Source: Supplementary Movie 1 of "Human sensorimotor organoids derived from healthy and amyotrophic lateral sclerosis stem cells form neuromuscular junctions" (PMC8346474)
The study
The authors grow human induced pluripotent stem cells (iPSCs) as floating spheres, pattern them for a week with FGF2, forskolin and a GSK-3 inhibitor (a WNT agonist) to produce neuromesodermal progenitors, then plate the spheres on Matrigel-coated dishes for adherent culture of up to 15 weeks. They ask which cell types arise, and compare lines from healthy people and people with amyotrophic lateral sclerosis.

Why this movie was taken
It is part of the basic description of the culture method, at the step after a sphere has been seeded on the coated surface. One field with one seeded sphere is shown in greyscale transmitted light (it looks like phase contrast); no fluorescent marker or colour label is seen. The iPSC line and the exact day after plating are not stated. The printed clock (h:min:s) runs from 0:00:00 to 28:15:00, which with the frame count suggests about 5 min per frame. Scale bar 1000 µm.

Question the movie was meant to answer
How do a seeded sphere and its cells behave on the coated surface over about a day?

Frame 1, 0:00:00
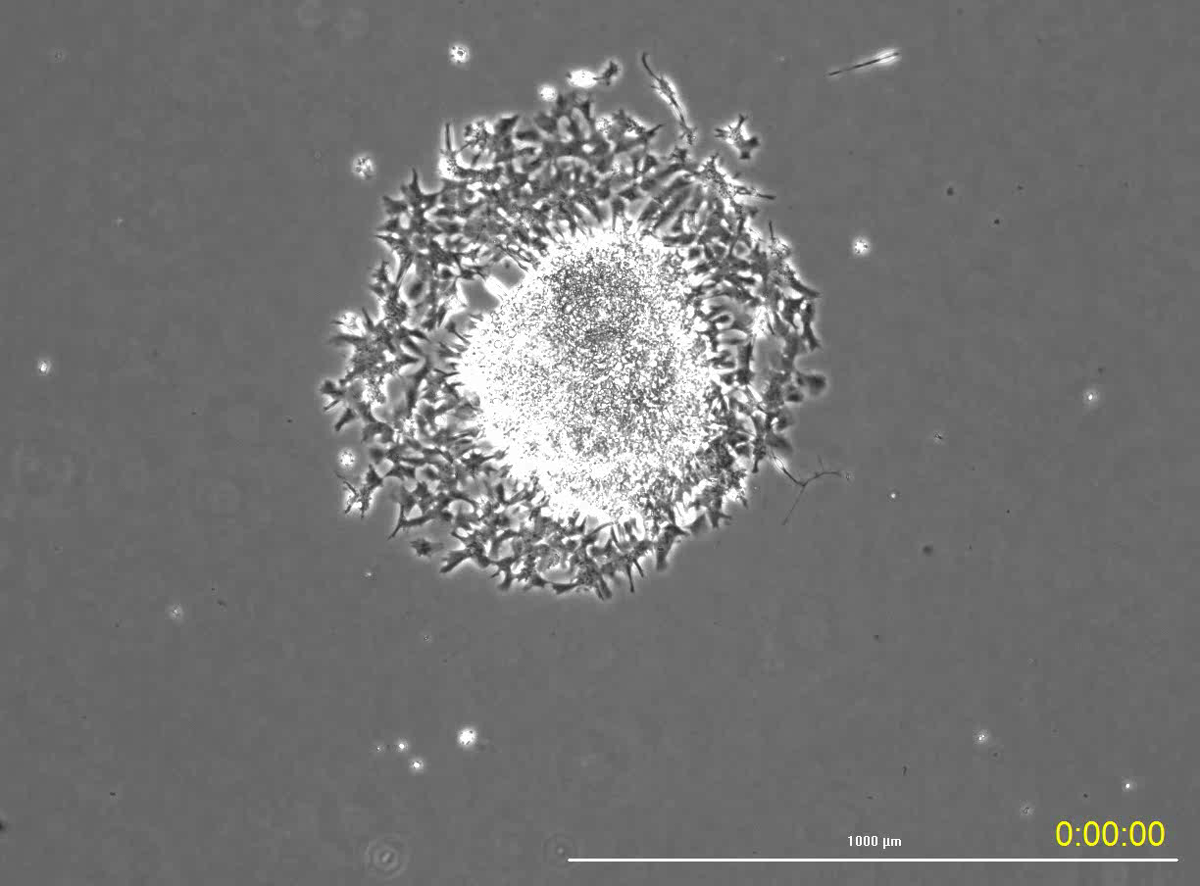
The seeded sphere has already attached and begun to spread: its cells are moving off a three-dimensional aggregate onto Matrigel, so the clock's zero is not the moment of plating. The compact core, roughly 430 by 510 µm, is still many cells thick and scatters too much light to resolve individual cells. Around it, a flat halo about 100-200 µm wide has formed on every side, so adhesion is not confined to one pole.

Halo cells are spindle-shaped or stellate with pointed processes, and they touch in a loose mesh with open gaps instead of forming a tight epithelial sheet. Many next to the core lie radially, as expected of cells crawling outward. A few elongated cells or processes extend beyond the rim, and isolated rounded bodies nearby are loose cells, whose health cannot be judged from one frame.

Neuromesodermal progenitors can yield both spinal neural and mesodermal derivatives. In other systems, integrins gripping laminin and collagen IV in Matrigel let actin-driven protrusions pull cells outward, while cadherins hold the aggregate together. The mesenchymal look fits this, but without markers I cannot assign fates. The movie will test whether the halo expands, whether the core flattens as it feeds it, and whether cells leave singly or collectively; division could also contribute.

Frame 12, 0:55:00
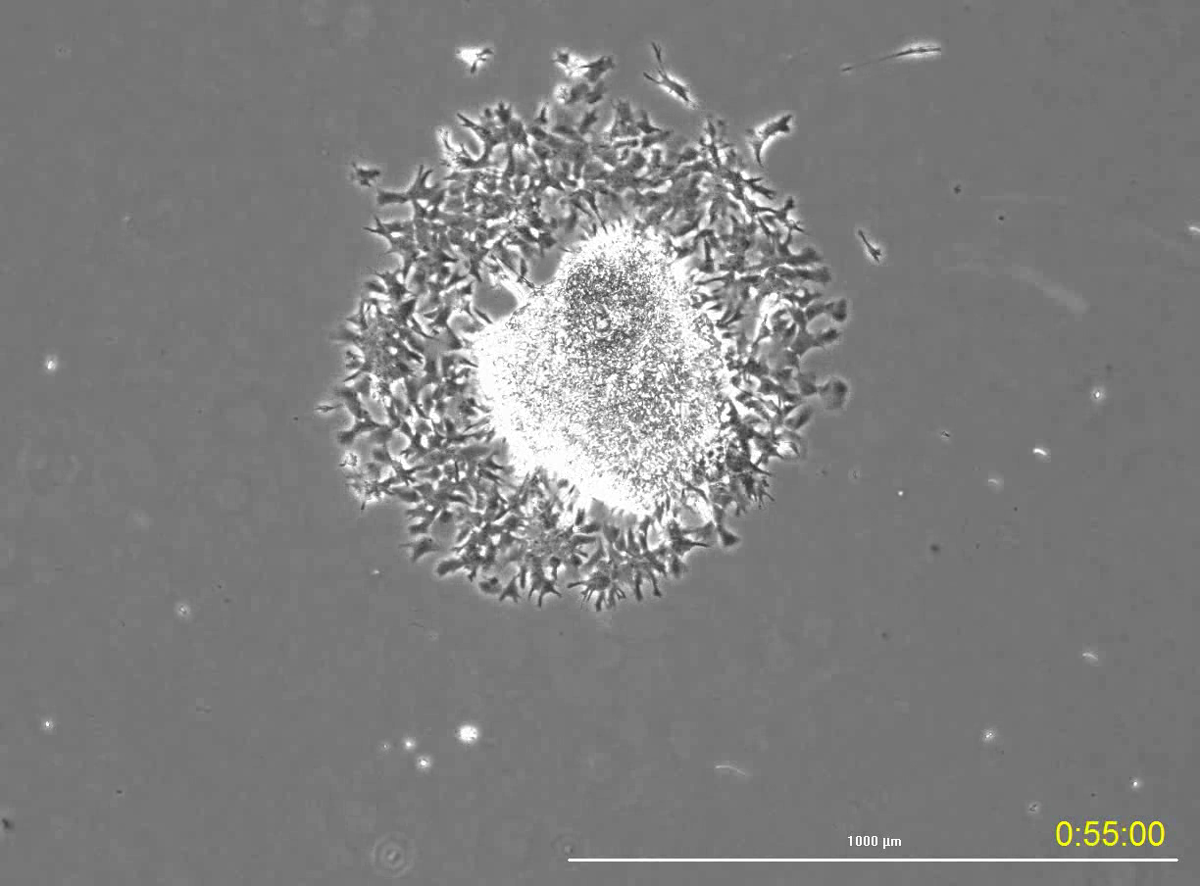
The halo creeps outward while the core stays thick and pulls itself into a new shape. Allowing for a slight field drift, the rim advances about 15-30 µm on several sides, although its top edge barely moves, so outgrowth is slow and uneven. Halo cells keep their spindle or stellate form and exchange positions and contacts.

Beyond the rim, three rounded cells flatten or put out processes, one becoming a clear spindle, so these loose cells are alive and able to grip the Matrigel. A distant bipolar cell extends its front about 60 µm while its rear lags, so it lengthens as it moves. The fine branched process beside the rim disappears, through retraction or detachment.

The core becomes more angular, with an indented flank where strands span a gap to the halo. That probably reflects actomyosin tension between cohesive core and gripping cells. Its footprint has not widened, so feeding of the halo remains unproven.

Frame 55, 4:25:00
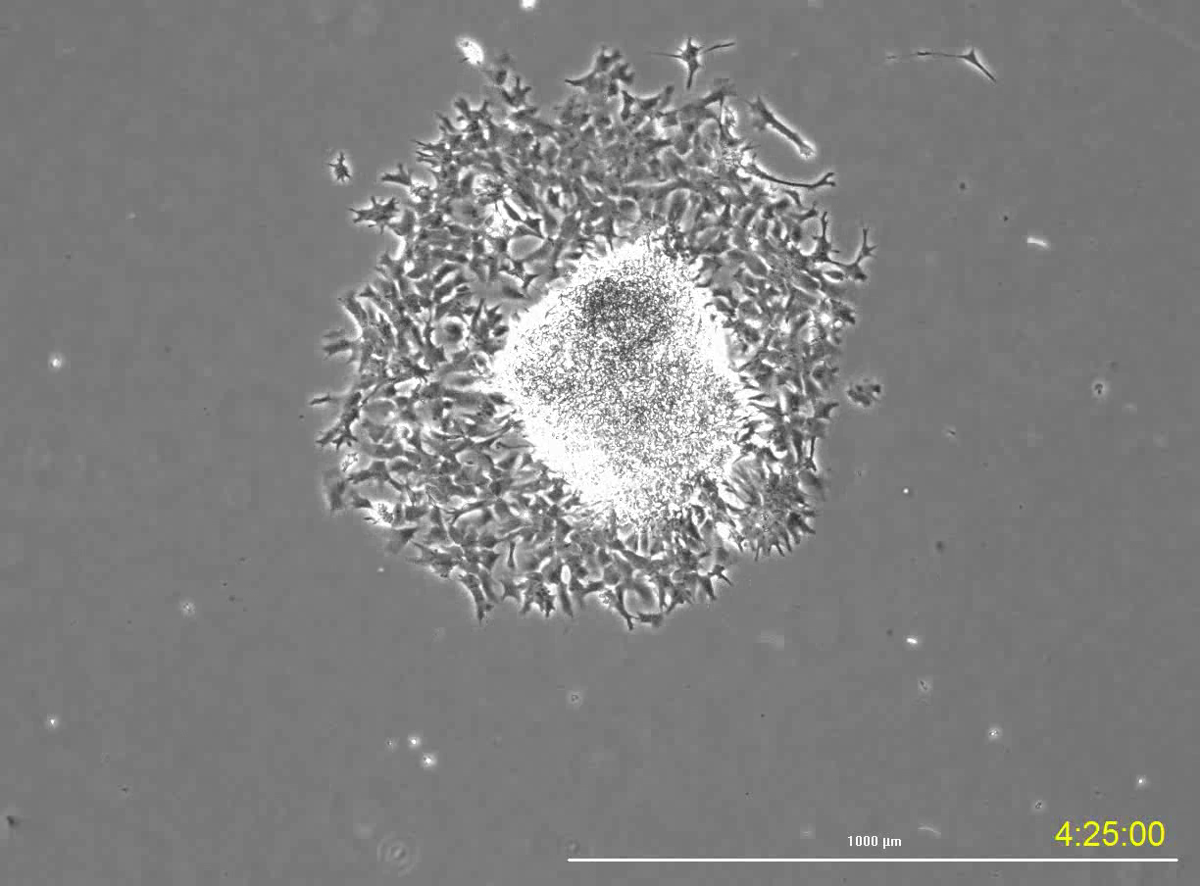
The sphere is probably now feeding cells into the halo, because one flank of the core loosens into dark, radially aligned cells. These spread into a fan, and the nearby rim advances roughly 60-80 µm, against about 20-40 µm on the opposite side and below. This partly answers the feeding question, though division could add cells.

The core stays thick and similar in area but shifts about 20-30 µm toward that outgrowth. On its opposite, indented flank, the strand thins and is lost by about 3:20, the edge straightens, and halo cells fill most of the gap. Unequal traction from gripping cells probably pulls the core, with its own tension smoothing the flank.

Individual cells do not simply radiate outward. The distant bipolar cell repeatedly shortens, rounds and re-extends, ending with three processes, as expected of adhesion and contractile cycles. One spindle cell beyond the rim gains contact with the halo, while a small cluster separates from it, so membership is fluid.

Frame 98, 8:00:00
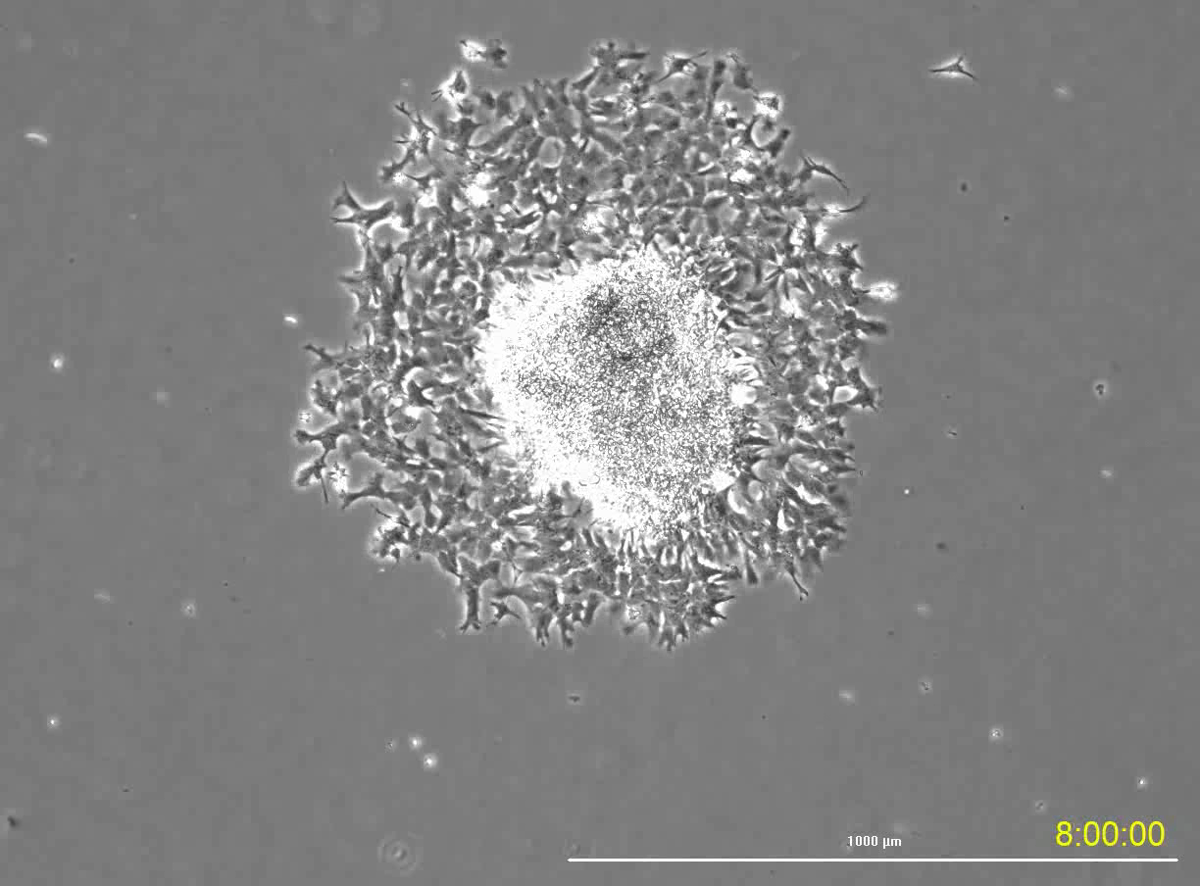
The sphere now loosens along most of its edge instead of at one flank. Dark, radially aligned cells, earlier clearest in one fan, line much of the core's perimeter, which strengthens the idea that the aggregate feeds the halo. The rim advances about 30-50 µm at the sides and below, but hardly at the top. Instead, cells there pack more tightly, so arrivals, and possibly divisions, fill gaps as well as extend the halo.

The core also reshapes: its once-indented flank bulges about 50 µm over the halo, mostly by 6:15, while its upper edge draws back slightly. Thick tissue is probably redistributing between adhesion and cohesive tension, so the earlier shift was not a lasting one-way pull.

The advancing halo takes in the detached cluster and several outlying spindle cells, so spreading is collective, with loose individuals joining and leaving. The distant cell rounds, then re-extends three processes without a visible daughter, favouring a motility cycle over mitosis.

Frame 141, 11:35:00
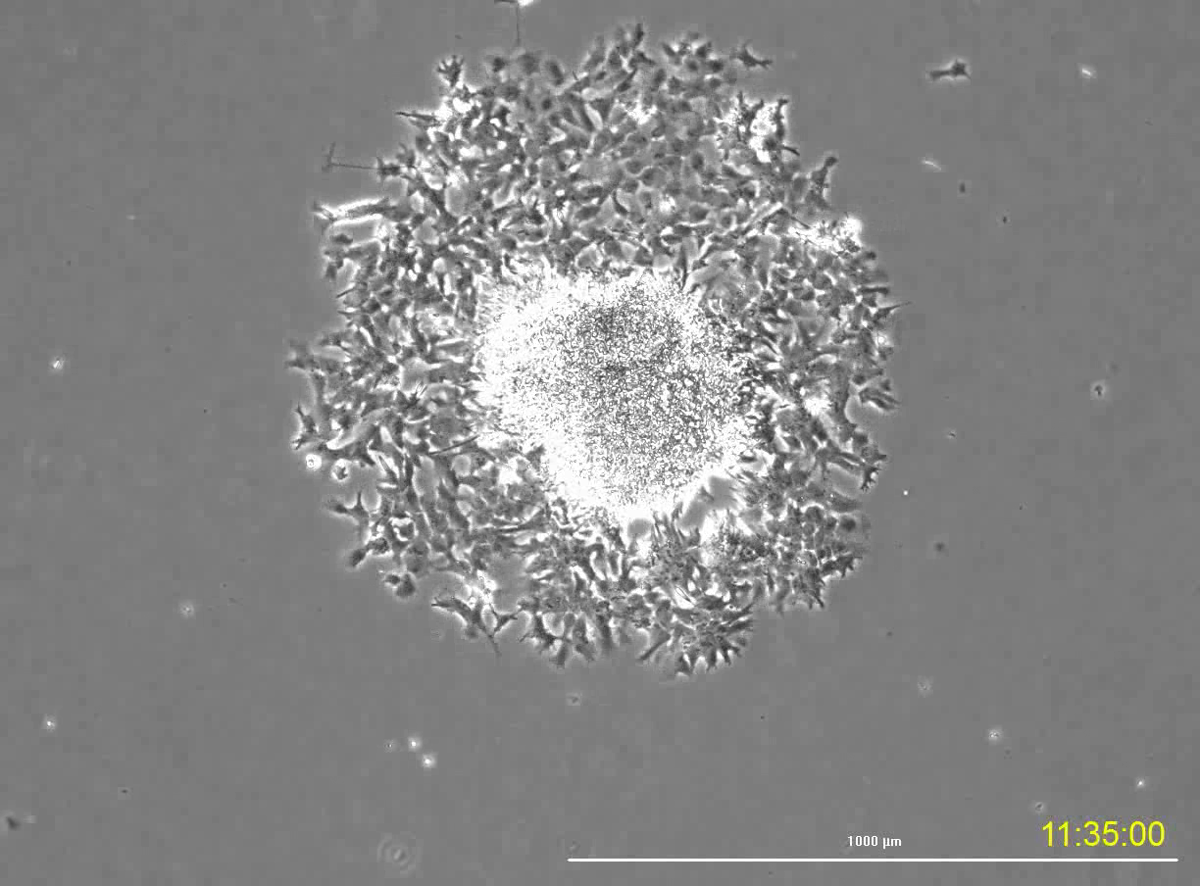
The sphere's core now draws itself into a rounder, more compact shape while the halo keeps spreading, so the two parts move in opposite directions. The core shortens by roughly 60 µm along its long axis with little change in width, and its pointed lower end retracts mostly after 9:10. Pale, sparsely covered patches open beside its lower flank by 11:35, probably where contractile core tissue pulled free of adherent cells. The smaller footprint could mean rounding up, cell loss to the halo, or both; thickness is not visible.

The halo advances most, about 50 µm, beyond the lower flank where those patches open, about 25-30 µm at the top, bottom and sides, and hardly at its upper shoulders. The top rim, earlier almost stalled, resumes outgrowth after its cells crowded, consistent with crowding favouring outward migration, though division may help.

Bright clumps develop along the upper rim, and rounded cells appear on another side. These could be piled, dividing or detaching cells. The distant cell shortens its processes but hardly travels.

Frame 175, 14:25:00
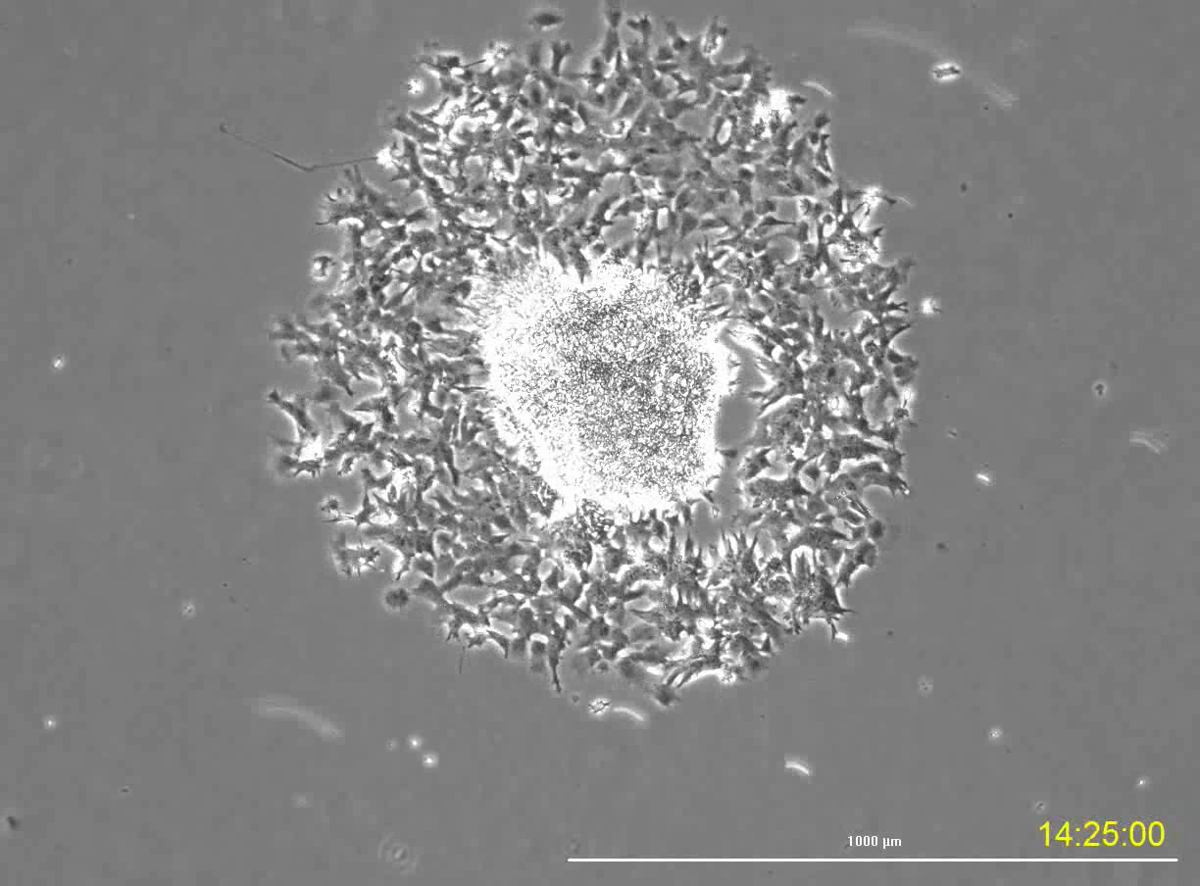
The sphere's core tears away from the halo along one flank, which supports the idea that contractile tissue was pulling free. The small bare patches at its lower edge lengthen up that side, reaching mid-flank by 13:00 and most of the flank by 14:25. The core edge retreats about 40-50 µm while neighbouring halo cells largely hold their place, so core-halo contacts probably fail before the halo's grip on Matrigel does. Strands still bridge the gap's ends, and the opposite flank keeps its fringe of radial cells.

The rim beyond the gap nevertheless advances about 30 µm, as far as on the opposite side, with somewhat more below, so short-term outgrowth needs no direct supply from the core there.

One rim cell probably sends out a fine process. Its tip first extends, then contracts into a compact swelling that re-extends at both ends, until the process spans about 270 µm. It could be a neurite or a process drawn out by a moving cell. The distant cell contracts again by 14:25 but keeps short processes and never becomes a sphere, so this looks like its motility cycle more than mitosis.

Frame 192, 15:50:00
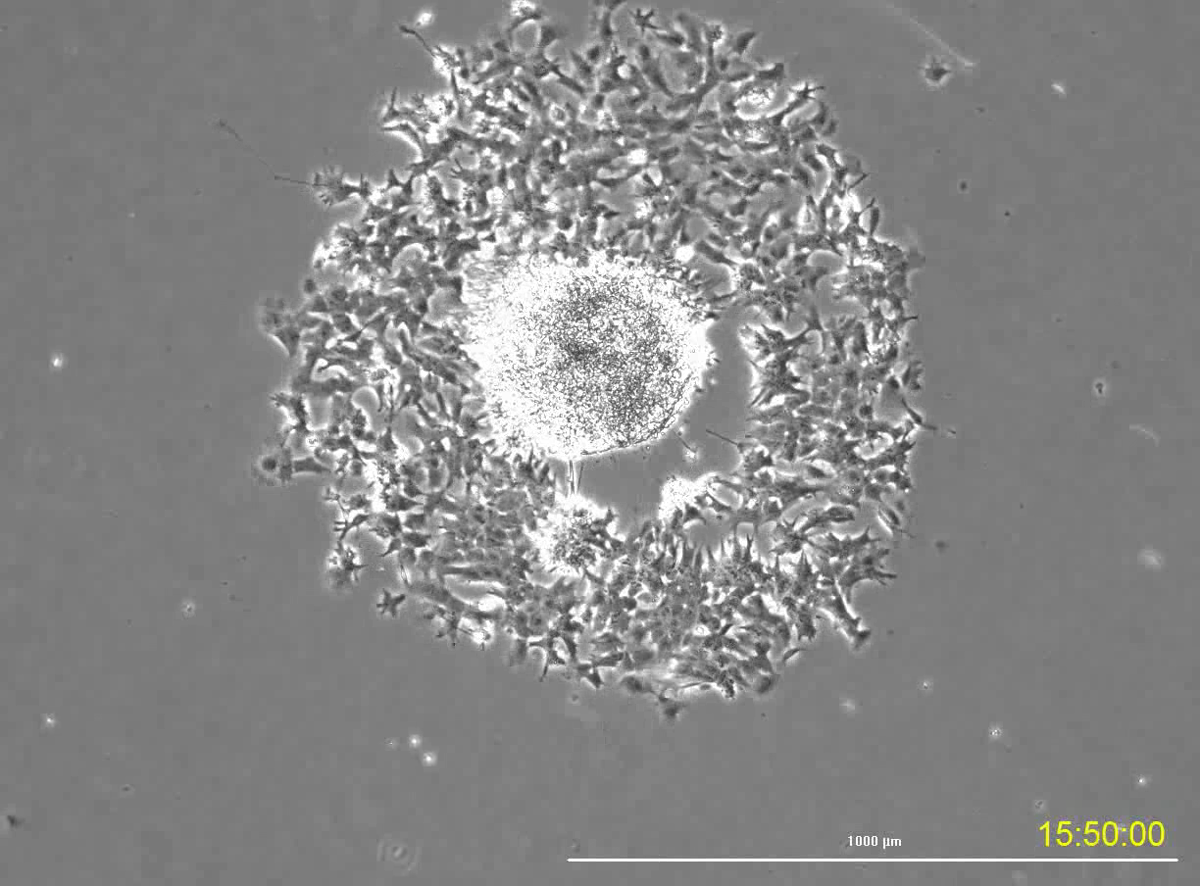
The sphere's core breaks its remaining hold along the lower side and snaps into a rounder mass, the strongest sign so far that it was under tension. A second tear opens beneath it by 15:20, crossed by strands. One corner still holds at 15:45, between the two gaps; within the next 5 minutes it lets go, springs back about 120-150 µm, and the gaps merge into a crescent. So sudden a recoil suggests stored tension released at once, more than fresh contraction, though frames 5 minutes apart cannot give its true speed. The lower edge retreats about 80-100 µm overall and becomes smooth. In other cell aggregates, stress carried by cadherin contacts drives such withdrawal from a substrate (PMC11285874).

Neighbouring halo cells stay put, as before. Thick clumps remain on the halo, one joined to the core by taut strands and another where the corner stood, so the break probably ran partly through core tissue. The smaller footprint thus reflects some tissue loss as well as rounding. The opposite and upper sides remain attached.

The outer rim advances only slightly. The distant cell re-spreads with several short processes and no visible daughter, again arguing against mitosis.

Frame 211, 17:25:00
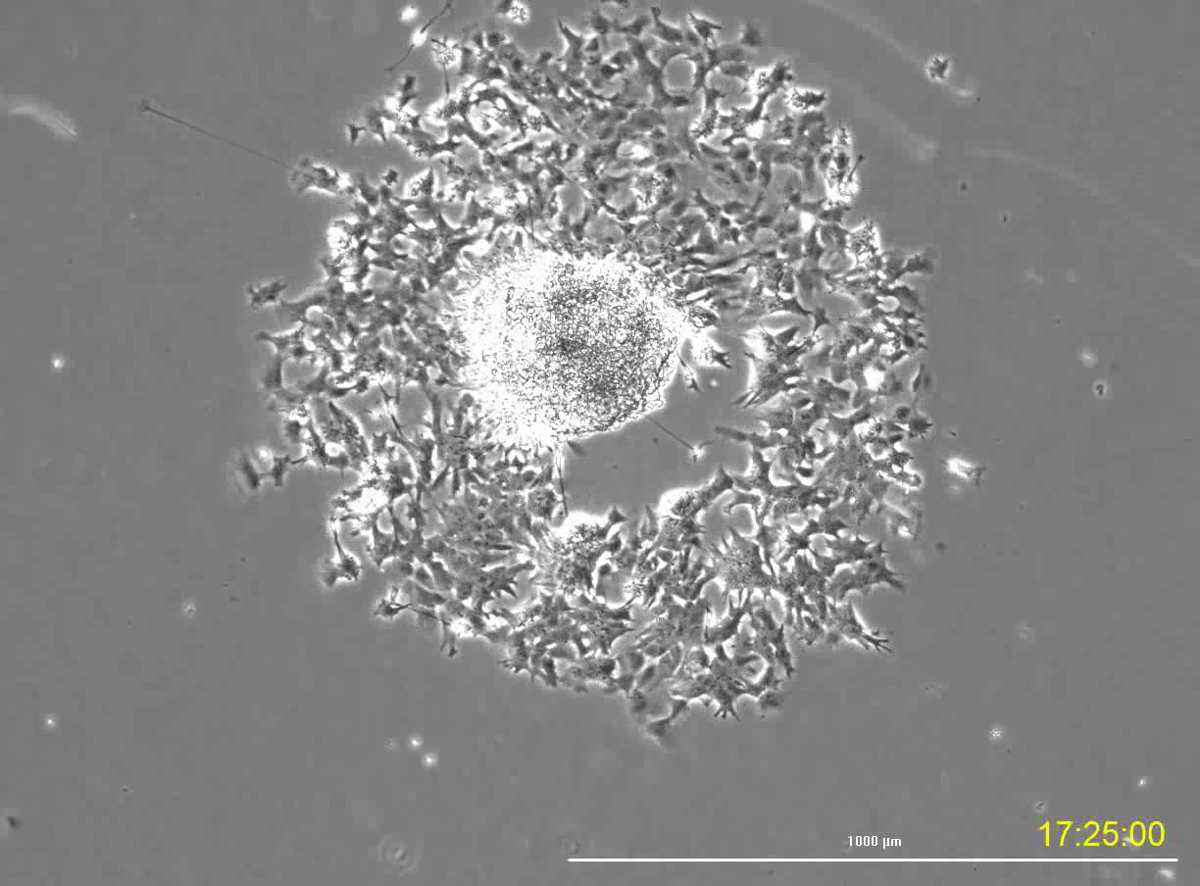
The sphere's core puts cells back onto the bare Matrigel at one corner after its recoil. Along the upper flank of the gap, short spikes by 16:20 give way to a small fan of cells, drawing the core into a blunt corner; by 17:25 these nearly reach the halo. The core can therefore probably still adhere and release cells there. Its lower edge flattens and withdraws another 20-40 µm, so contraction continues more slowly where no cells spread, and much of the gap stays open.

Clumps stranded on the halo flatten, with cells fanning out around the larger one, so torn-off tissue remains motile and probably adds cells to the halo. A cell left inside the gap keeps a fine process to the core edge; it was already there just after the recoil, so the retreating core probably drew it out.

The outer rim moves little, although one cell separates from it. The rim's long process barely changes until 16:35, then its tip advances about 110 µm in 50 minutes. Its straight shaft and small expanded tip suit a neurite or an exploratory migratory process.

